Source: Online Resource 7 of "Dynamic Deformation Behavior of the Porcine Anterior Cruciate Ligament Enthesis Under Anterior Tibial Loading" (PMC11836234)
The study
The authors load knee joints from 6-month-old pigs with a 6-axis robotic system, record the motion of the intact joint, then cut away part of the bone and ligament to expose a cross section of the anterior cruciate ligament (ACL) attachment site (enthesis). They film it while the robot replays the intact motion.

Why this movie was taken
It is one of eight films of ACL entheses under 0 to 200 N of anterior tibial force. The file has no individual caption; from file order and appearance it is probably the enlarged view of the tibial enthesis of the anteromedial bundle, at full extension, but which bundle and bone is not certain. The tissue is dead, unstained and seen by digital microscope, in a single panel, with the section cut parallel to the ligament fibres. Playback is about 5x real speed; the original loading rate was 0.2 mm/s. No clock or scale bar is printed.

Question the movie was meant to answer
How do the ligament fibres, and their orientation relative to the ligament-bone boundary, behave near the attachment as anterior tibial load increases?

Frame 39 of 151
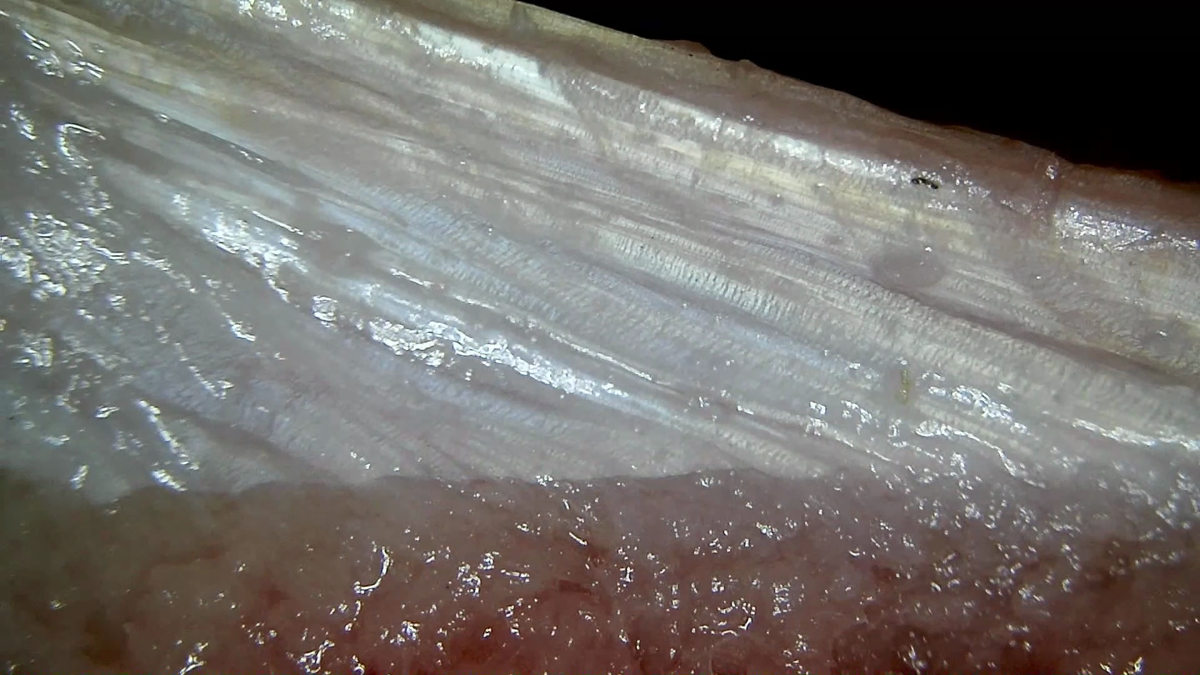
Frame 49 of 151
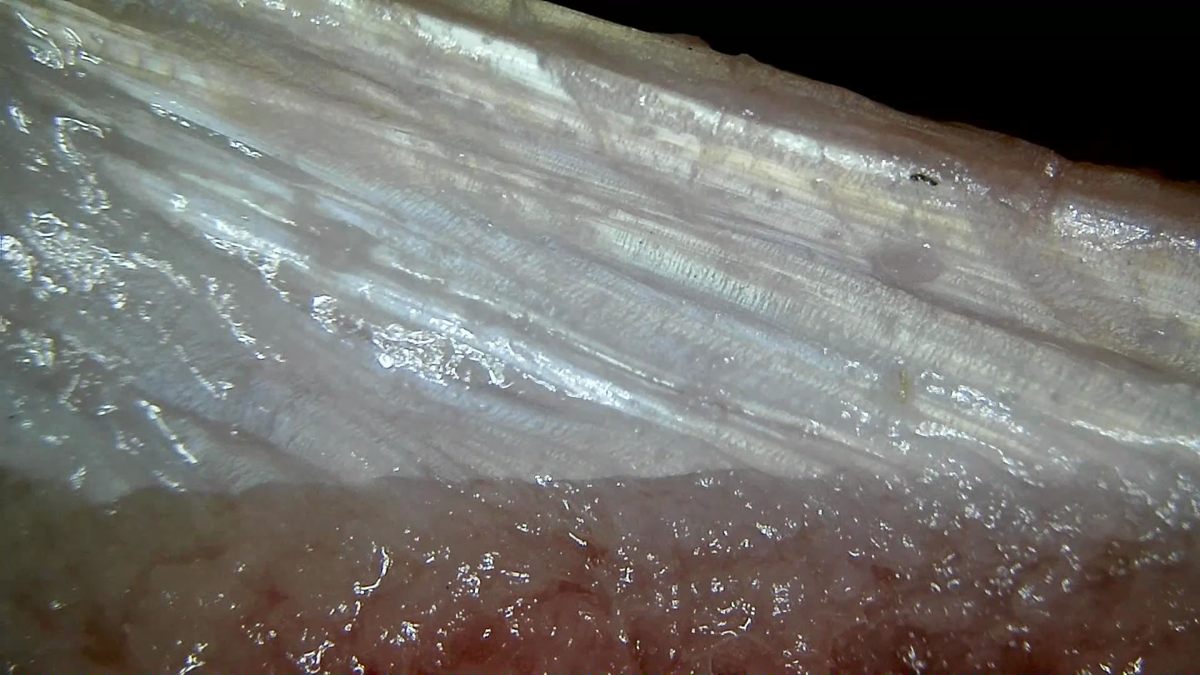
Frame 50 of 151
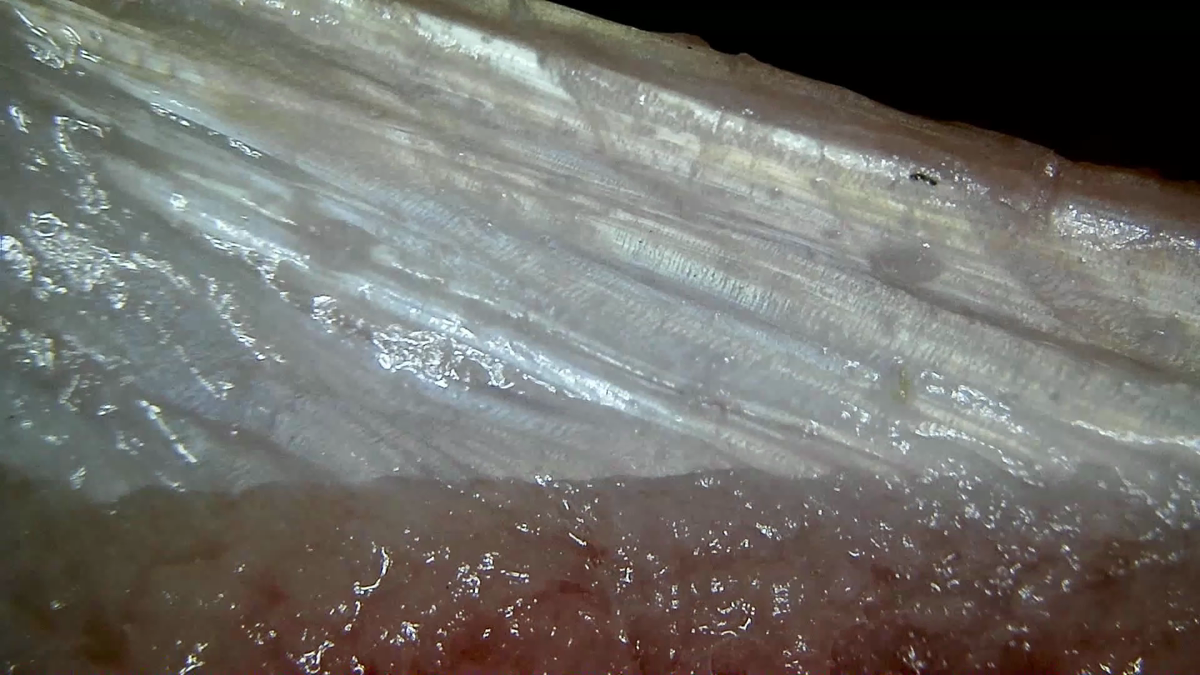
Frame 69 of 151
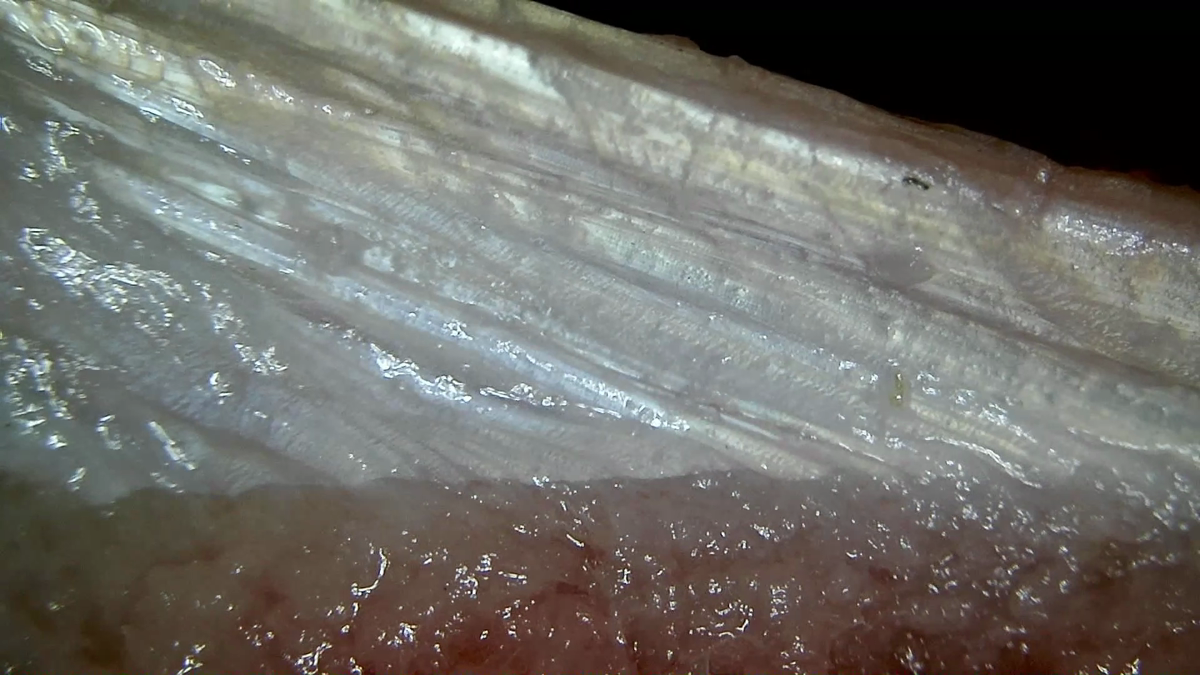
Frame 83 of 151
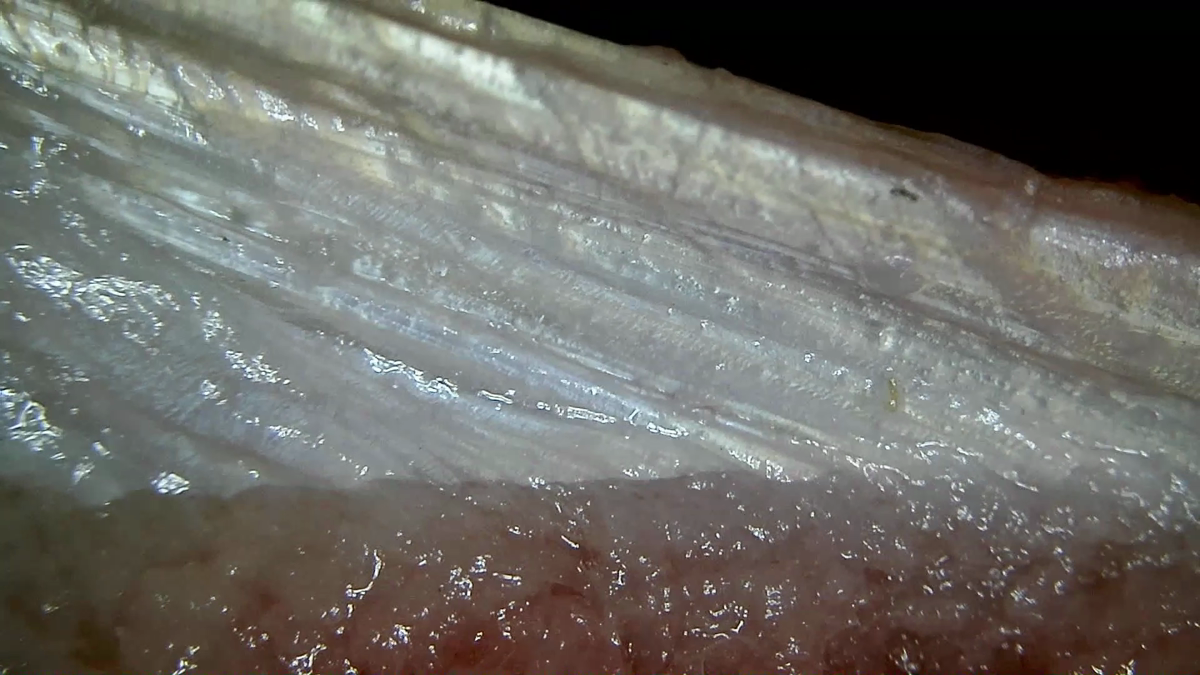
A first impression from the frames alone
Coarse cross-folds form in a superficial fascicle while deeper fascicles straighten. Seen: this fascicle is smooth across its fibres at frame 1. Faint coarse partitions are present by frames 48-56, become strong high-contrast folds by about frames 82-121, and soften near the end. Their spacing is much wider than the fine bands elsewhere, and they appear as the fine bands disappear. Known: tension removes crimp, so new transverse folds fit shortening, slack or shear along a fascicle better than stretch. Inference: one layer may be compressed or unloaded lengthwise while its neighbours tighten, either because the ligament bends over its attachment or because sectioning freed this fascicle at one end. If the intact ligament does this too, anterior loading would put tension and local buckling side by side in one bundle. A cutting artefact or a change in lighting angle remains plausible.

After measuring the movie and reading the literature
Coarse ridges on ligament strand: cause unproven
In one film of a cut pig knee ligament, one surface strand develops coarse cross-ridges as load rises, but tracking finds no consistent lengthwise shortening, so relief on the cut surface is a likelier, though untested, cause than squeezing.

A fascicle under tension should become smoother as its crimp is pulled straight. In one fascicle of this one film, coarse cross-folds instead strengthen as load rises. The first reader suspected lengthwise slack or compression.

First, the limits. The tests that would decide the cause (depth, light turned, unloading, tracing the fibres to bone) cannot be run on this film. The strain test that could be run came out mixed.

The folds are seen and measured. Contrast grows about fivefold, gradually, on both sides of a brightness step. Three borders were followed. Faint borders are already present at frame 30, so load strengthens a pattern that was there early. Border spacing stays at 33-34 px up to frame 72 and 31-35 px from frame 80. Between those periods the darkest edge of two borders switches sides, with both edges visible at frame 80. That corrects my earlier claim of unchanging lines.

Is the fascicle shortening? Over frames 61-121, template tracking with 24 settings gives +2.2% for the whole path and +2.8% for the folded zone, range -0.8 to +9.1. That method under-reads compression in the folds: an imposed 10% read as 5.5%. A patch fit that recovered imposed strains closely gives -2.5 to -4.1% in four of six settings and about +3.5% in the other two. Large compression is therefore disfavoured; a few percent remains possible, and tilting of the surface would look the same.

Upper layers lose sharpness while bone does not after frame 31, so late softening is probably defocus. The authors cut this surface and peeled fibres from it. I infer, at about 50%, that existing surface relief is tilted or sheared into view. Local compression (20%), opening nicks (18%) and lighting alone (12%) remain.

None of five other films shows the blocks, by eye on a few frames, but none repeats this region at this magnification, so repetition is untested. The source passages read describe crimp loss, not folds. Six of eight figures were opened; Fig. 5 crops or covers the folded corner.

The nearest paper I opened describes folding of intact human ACL fibres at the femoral attachment on flexion. What remains new is only a description of repeated relief in one cut fascicle. Its likeliest status is a preparation or viewing effect, which is inferred, not shown.

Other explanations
Local lengthwise compression or buckling, about 20% (raised after). For: coarse relief; -2.5 to -4.1% in 4 of 6 affine settings, a method that read imposed -10% as -9.8% and -5% as -4.9%; template median -2.3% at frames 31-61, range -7.5 to +3.9. Against: 2 of 6 affine settings positive; template median positive at 61-121; border spacing does not fall within either period; whole path lengthens. The template method under-reads in the folds (-10% read as -5.5%).
Blade nicks or partial tears opening, about 18%. For: fixed borders, early faint lines, darkening clefts, MOESM3's gap. Against: spacing hardly grows, and the blocks are regular.
Light angle or exposure alone, about 12%. For: tissue travels over 100 px through the light field and glare shifts; the darkest edge switches. Against: in-plane rotation about 4 degrees, gradual growth, different behaviour in adjacent layers by eye.

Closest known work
Nearest opened: PMC4348375 (passages): human ACL fibres fold at the border of the fan-like femoral attachment on flexion. Same: ACL folding with joint motion. Differs: femur, flexion, one macroscopic fold, uncut fibres. What is left as new is only the description of repeated cross-relief, about 0.1 mm apart, in 1 cut fascicle under anterior load.
PMC11836234 (source, opened): same film, crimp loss; folds not described.
PMC4606738 (passages opened): axial stress gradients and interfibrillar shear at a notch in tendon fascicles. Same: partly cut fascicle under tension. Differs: no folds described in the passages read.
PMC4855636 (not opened; abstract): fibre kinks after cyclic overload; differs: fatigue damage.
PMC3981497 (not opened; abstract opening): matrix buckling in overloaded Achilles tendon; differs: diseased biopsies.

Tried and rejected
Dense flow before frame 61 was not trusted as a strain measure: one interval jumped 23.9 to 33.8 px beside moving glare. Flow still positions the strips, so border positions carry its drift, though spacings less so. Its along-fibre displacements across layers were too irregular to use for shear. A single-setting template run gave +8% for frames 1-151; 24 settings gave smaller, scattered values. The 10% shortening of the rightmost interval was not used because an anchor matched at only 0.73, but it does go against my reading. The affine fit was added as the missing calibrated test and came out mixed. Bone lengths changed by about 1% or less, so zoom of the bone plane is not the cause; tissue outside that plane could differ.

